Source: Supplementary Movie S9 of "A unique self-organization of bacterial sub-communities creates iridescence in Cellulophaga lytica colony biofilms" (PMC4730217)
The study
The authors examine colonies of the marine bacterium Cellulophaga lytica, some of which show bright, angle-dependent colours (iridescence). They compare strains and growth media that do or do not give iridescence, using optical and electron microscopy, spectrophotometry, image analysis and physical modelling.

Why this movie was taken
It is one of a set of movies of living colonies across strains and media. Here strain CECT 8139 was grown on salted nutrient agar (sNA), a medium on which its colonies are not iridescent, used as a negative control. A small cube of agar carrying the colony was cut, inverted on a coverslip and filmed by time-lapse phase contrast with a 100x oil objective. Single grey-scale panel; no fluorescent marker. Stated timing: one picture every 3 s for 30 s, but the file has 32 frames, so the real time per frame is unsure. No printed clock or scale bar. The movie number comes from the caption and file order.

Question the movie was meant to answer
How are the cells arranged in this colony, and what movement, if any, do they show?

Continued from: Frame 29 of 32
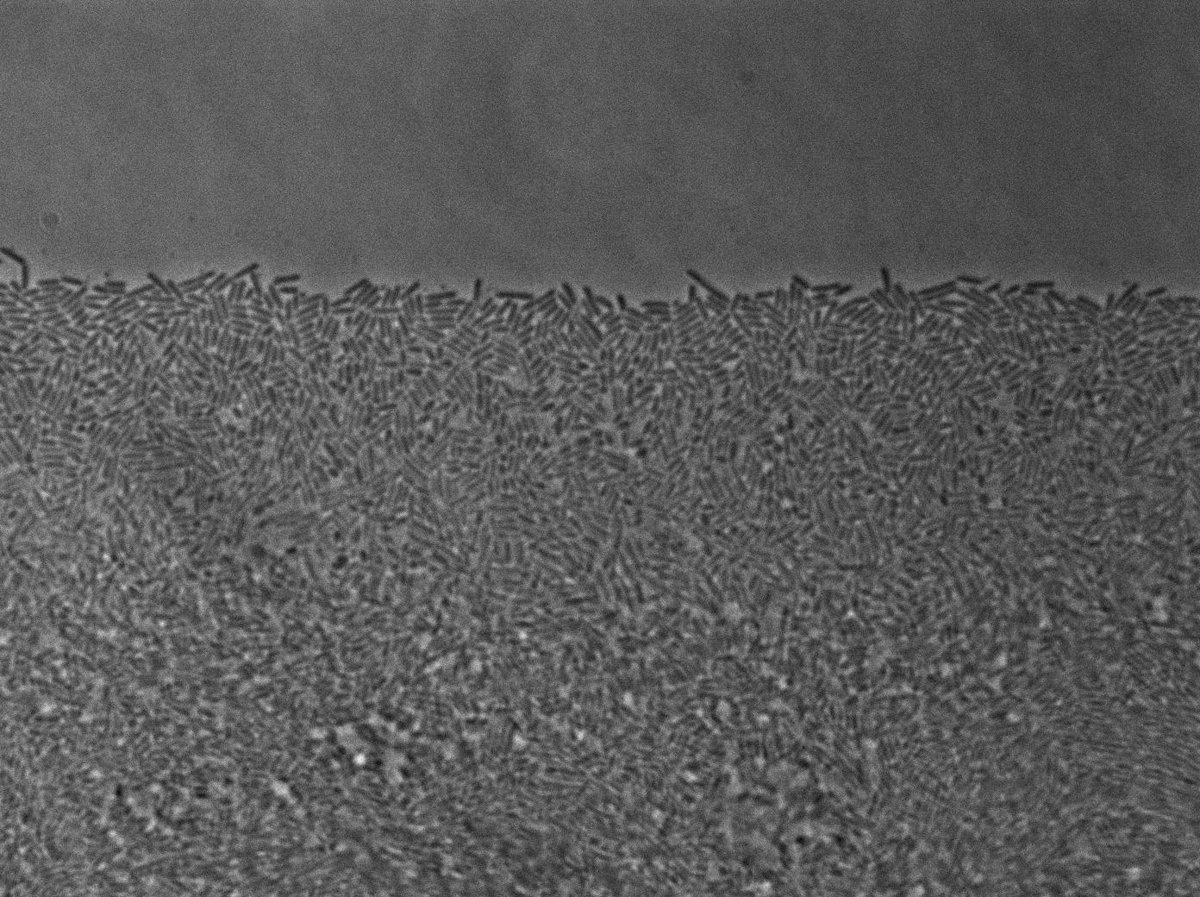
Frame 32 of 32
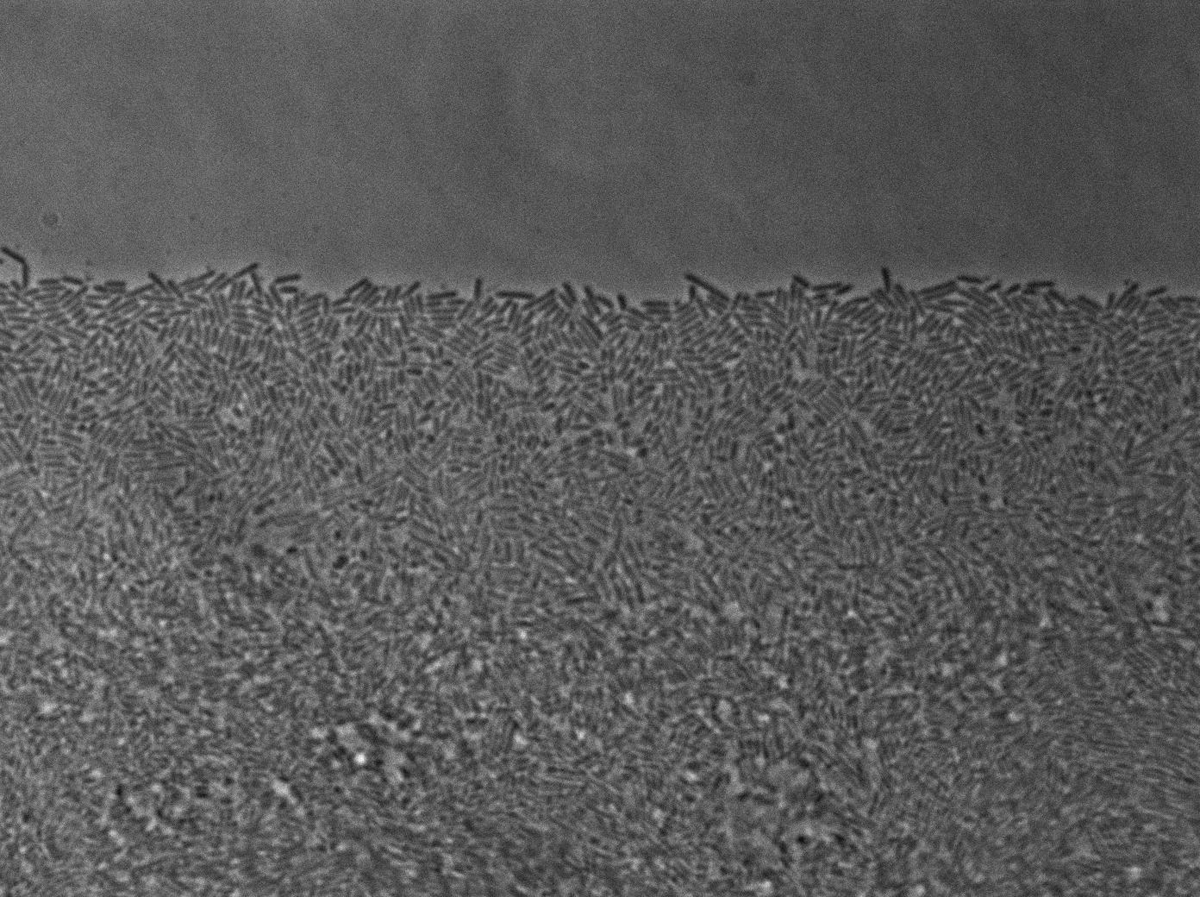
The colony finishes as a crowded, almost motionless mosaic, but one edge cell finally moves. The long rod that leaned out over a short upright neighbour swings by about ten degrees between two consecutive frames, 30 and 31, and then holds: its base stays put while its free end drops back toward the margin by about a rod width. Nothing around it moves with it. A sudden swing after slow yielding suggests that an attachment gave way and the rod was pulled down, perhaps by the fluid film or a sticky neighbour; a brief push by its own surface adhesins is also possible. It is a pivot, not a glide.

Elsewhere the rods keep their neighbours and angles, and the slow drift common to the whole field continues. Taken together, the movie shows side-by-side packing that changes direction within a few cell lengths near the edge, and no detectable gliding. That disorder probably prevents the long-range repeat needed for iridescence, though the stacking of the thick interior was never resolved.

In the companion movies of this strain on two media that do give iridescence, prepared and filmed in a similar way, cells stream past one another. Mounting alone is therefore unlikely to explain the arrest; suppression of gliding on this medium is the better explanation, though stronger adhesion could contribute.

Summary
*Cellulophaga lytica* rods form a crowded sheet at the colony margin, a few cells jutting onto bare agar. Near the edge, neighbours lie side by side in packets of a few rods, and direction changes within a cell length or two. Farther in, cells overlap, probably in several layers, and one deep region has longer parallel streams.

No rod glides from frame 1 to frame 32: about 30 s if the whole file spans the stated duration, as the frame counts of the companion movies suggest, or about 93 s at 3 s per frame. Packets keep their members throughout. The whole field drifts steadily by less than a rod width, most simply drift of the sample. Small exceptions are passive-looking: a few packets settle by up to about a third of a rod width, mostly before frame 25, and one long edge rod tilts slowly by about four degrees, then swings about ten degrees between frames 30 and 31. Sub-cellular specks jiggle ahead of the front throughout, suggesting a thin fluid film there.

Gliding relatives crawl using surface adhesins driven by a motor linked to type IX secretion. Here that machinery is probably inactive, or its force is resisted by adhesion, matrix or neighbours. Growth would be too slow to show.

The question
Largely answered for movement: near-edge rods keep the same neighbours, with no gliding, flow or advance. In companion movies of the same strain on two iridescent media, the cell pattern is largely rearranged over the same number of frames, so similar mounting does not by itself stop the cells. An earlier study also saw no gliding cells of this strain on salted nutrient agar (PMC3531331). Very slow creep and small shuffles among unresolved interior cells remain possible.

For arrangement, the thin margin is clear: small packets with mismatched directions and no visible long-range lattice. Alignment is essentially lost within about two rod lengths, whereas in the companion iridescent colonies it extends clearly farther. This fits the lack of iridescence, but the thick interior's stacking is unresolved. The movie cannot show that disorder causes the missing colour, or that immobility causes the disorder; a mutant of this strain defective in gliding is almost non-iridescent (PMC3531331), which supports a link.

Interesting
1. Projecting rods stay still beside jiggling specks, with open agar on one side, so neither jamming by neighbours nor a dry surface is enough to explain arrest. One long rod then swings suddenly about its base, perhaps when an attachment fails. I am confident of the swing, unsure of its cause. Test: track labelled surface adhesins on edge cells, before and after adding liquid, on this medium and an iridescent one.

2. Dark, compact cells gather in patches, some beside loosely packed pockets. They could be rods standing on end, short cells or dying cells; the pockets could hold matrix, fluid or lysis remains, and the specks could be vesicles or debris. Confidence in any identity is low. Test: confocal stacks with membrane, viability and matrix stains.

3. Packets resemble small sister families, and the bent pair at the edge could be recently divided cells still joined at their ends. Growth, rather than gliding, may therefore set the local order, as in dense *Escherichia coli* sheets that break into aligned microdomains (PMC6180060). Confidence is low to moderate. Test: hours-long lineage tracking from single cells, comparing wild type with a gliding mutant.

